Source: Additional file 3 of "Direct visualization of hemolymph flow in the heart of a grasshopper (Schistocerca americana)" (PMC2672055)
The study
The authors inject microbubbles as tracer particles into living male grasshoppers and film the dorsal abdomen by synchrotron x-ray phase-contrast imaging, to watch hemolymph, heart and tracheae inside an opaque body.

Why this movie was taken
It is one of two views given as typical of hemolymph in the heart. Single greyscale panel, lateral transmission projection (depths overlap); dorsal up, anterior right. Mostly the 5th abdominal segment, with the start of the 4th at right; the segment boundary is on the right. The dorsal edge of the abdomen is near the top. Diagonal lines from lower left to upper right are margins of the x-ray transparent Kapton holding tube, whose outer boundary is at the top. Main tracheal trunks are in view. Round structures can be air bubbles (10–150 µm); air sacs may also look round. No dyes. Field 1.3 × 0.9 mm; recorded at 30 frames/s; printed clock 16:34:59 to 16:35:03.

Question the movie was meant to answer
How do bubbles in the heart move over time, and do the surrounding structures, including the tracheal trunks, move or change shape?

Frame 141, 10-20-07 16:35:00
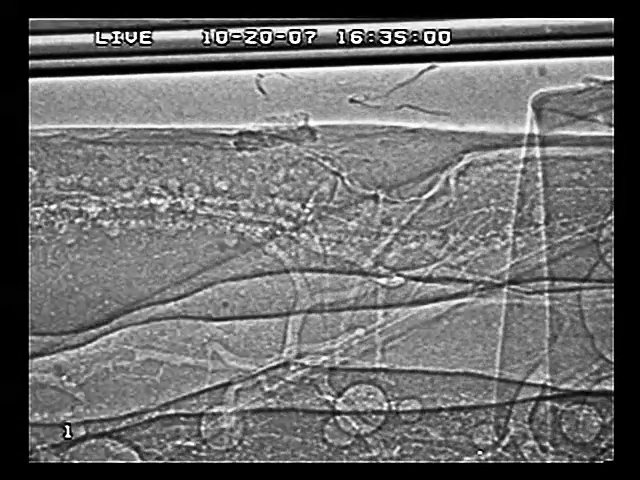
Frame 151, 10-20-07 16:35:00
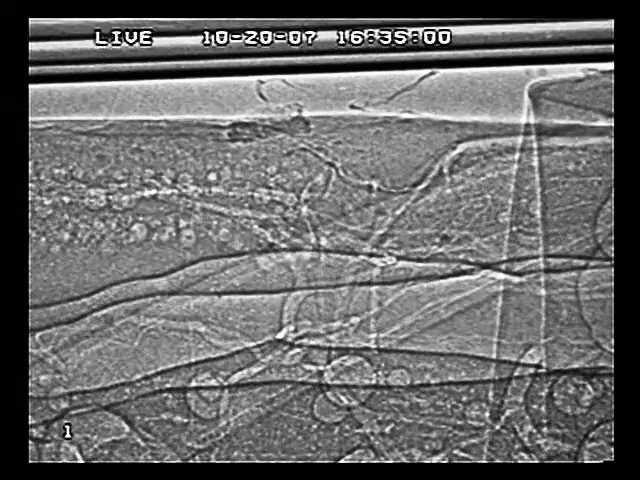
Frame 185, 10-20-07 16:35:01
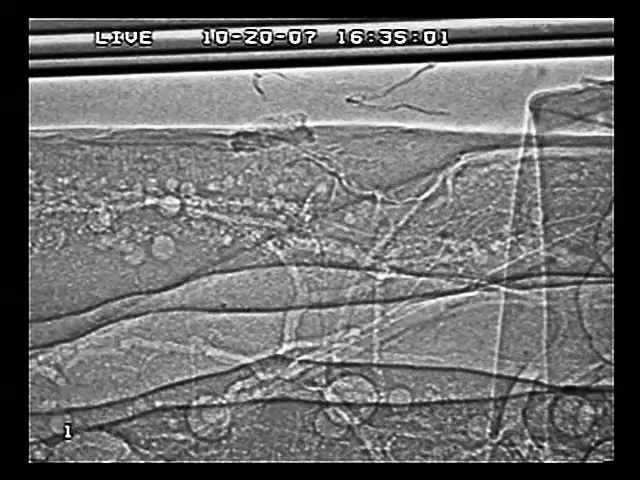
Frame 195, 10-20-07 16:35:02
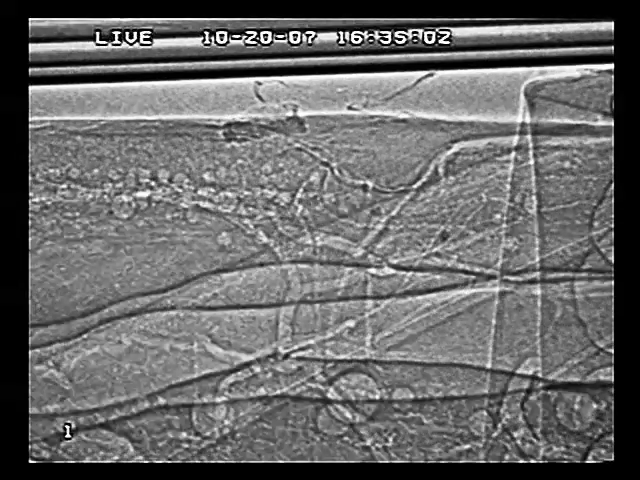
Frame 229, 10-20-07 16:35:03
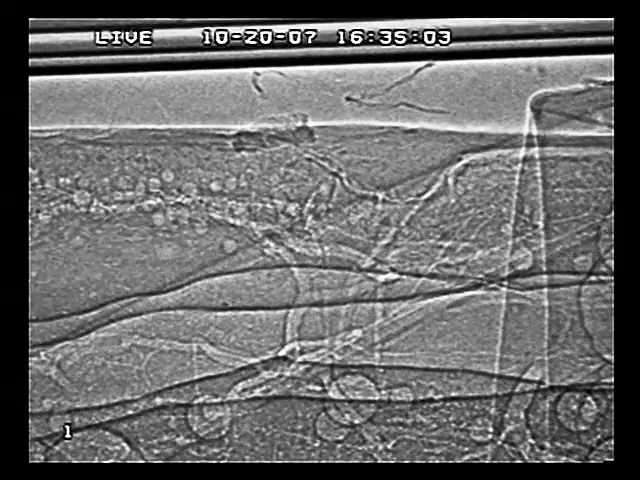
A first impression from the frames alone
Deep bubbles look sharp for a single frame and then vanish. Seen: at about frames 184-185 bubbles up to about 50 µm across stand roughly 90-100 µm below the strand, with others near the boundary. They have crisp rims, yet adjacent frames show only faint streaks. Notes 3 and 4 read this as bubbles too fast to see, but a fast bubble should also smear in its own frame. Inference: flow may stop for about one frame between opposite phases, such as the turn from filling to ejection, or effective exposure may vary between frames. If flow stops, these frames sample bubble depth inside the lumen and suggest that it extends well below the usual row.

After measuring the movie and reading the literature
Heart bubbles look sharp when flow nearly stalls
In one clip of a grasshopper heart, bubbles usually too blurred to see turn crisp for single video frames (seven times in about four seconds), most simply because the flow nearly stops for a moment, which fits the motion blur and flow reversals the authors already describe.

What was not settled comes first: the direction of flow on either side of the sharp frames could not be measured, and their link to the heartbeat is only suggestive.

Bubbles in this heart are mostly hidden by smearing while blood moves fast. The reader noticed that near frame 185 several bubbles below the dorsal row look crisp and are missing on either side. This is real. The clip is repeated in slow motion, so every recorded frame could be recovered. A bubble about 53 um wide lies roughly 95 um below the strand at 185, and is found in none of 14 surrounding frames.

It is not a lone oddity. Lateral detail below the strand jumps at 7 of 118 frames. A search of the whole picture flags 6 of these 7 and no other frame, always in the heart's row. In other movies it appears in 1 of 4: twice in the 'typical flow' companion, never in the two oscillatory-flow movies or the one without visible flow. Steady brightness and noise argue against changing exposure, and bubbles found in neither neighbour argue against blending.

The likely cause is ordinary. In simulation, for all seven events, the sharp frame allows about 0.5 mm/s or less, and the neighbours need at least 1.1 mm/s. The flow thus only has to change by one to a few mm/s between frames, modest beside the 9.5 mm/s the authors tracked. This remains an inference: neither a streak measure nor row profiles showed the smeared bubbles in adjacent frames.

That the near-stop marks the turn from filling to ejection is untested. Sharp frames follow 6 of 9 turning points of the tracheal edge; three have none, and chance is not excluded (p = 0.40 and 0.065). Of four complete compressions, two are marked at both ends, one at its end, one not at all. Frames 149 and 151 are sharp with 150 blurred, so one clean turn per beat is too simple.

The depth claim is weak. The paper already draws a lumen reaching far below the dorsal row, and a still deeper bubble drifts steadily through the event at 223, so depth in a projection does not place a bubble in the same stream.

The source paper states the exposure and motion blur, reports backflow in this movie, and plots forward, backward and zero flow elsewhere. It does not mention single sharp frames, but they follow from what it says. No closer report was found.

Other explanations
1. Varying exposure or shutter, about 3%. For: would sharpen single frames. Against: brightness flat (112.2, 111.9, 112.0), flat-field noise 9.06 at 185 between 9.45 and 9.71, controls unchanged at 185. The mid-tissue control is raised around 148-151, but as a broad bump, not a one-frame peak.
2. Editing blend, splice or field mixing, about 2%. Against: the bubbles are in neither neighbour, real-time and slow copies agree, row/column statistics are alike in 185 and 186. Raw interlaced fields are unavailable.
3. Bubble crossing the view fast within its own exposure, about 1%. Against: sideways rim nearly as sharp as a static bubble.
4. Slowing without reversal, or turning toward or away from the viewer, as the mechanism of some events, about 40% (a variant of the main explanation). For: 149 and 151 are sharp with 150 blurred, so not one clean turn; direction unmeasured.

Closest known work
Nearest: PMC2672055 (source, opened). Same animal and movie, motion blur at 16 ms, reversals, zero-flow intervals. What is left as new is only the count and timing of one-frame sharpening in this clip. PMC10036482 (opened, passages): particle tracking of hemolymph in wings and body of the same species, pulsatile flow; not stalls inside the heart. PMC6121077 (opened, passages): mosquito heart alternates contraction direction for whole periods, a different kind of reversal. PMC4351547 and PMC4726095 (abstracts only): x-ray tracking of CO2 microbubbles in rat pulsatile blood flow; same technique family, not insects.

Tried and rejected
Direction by plain cross-correlation: locked on static structure. Direction with static structure removed: peaks of 0.14-0.32, mostly near zero shift, no usable direction; positive control worked. Persistence of smeared material by row profile: not discriminating. Streak measure: no rise at 184 or 186. Timing: distance test p = 0.40, free-lag test p = 0.065; a naive calculation of 0.003 used a window chosen after seeing the data and is not relied on. First frame mapping made false duplicates and shifted peaks; corrected. Frame 123 is sharper mainly at the boundary (6.7 SD there, 2.7 below the strand) and was left out of the seven.

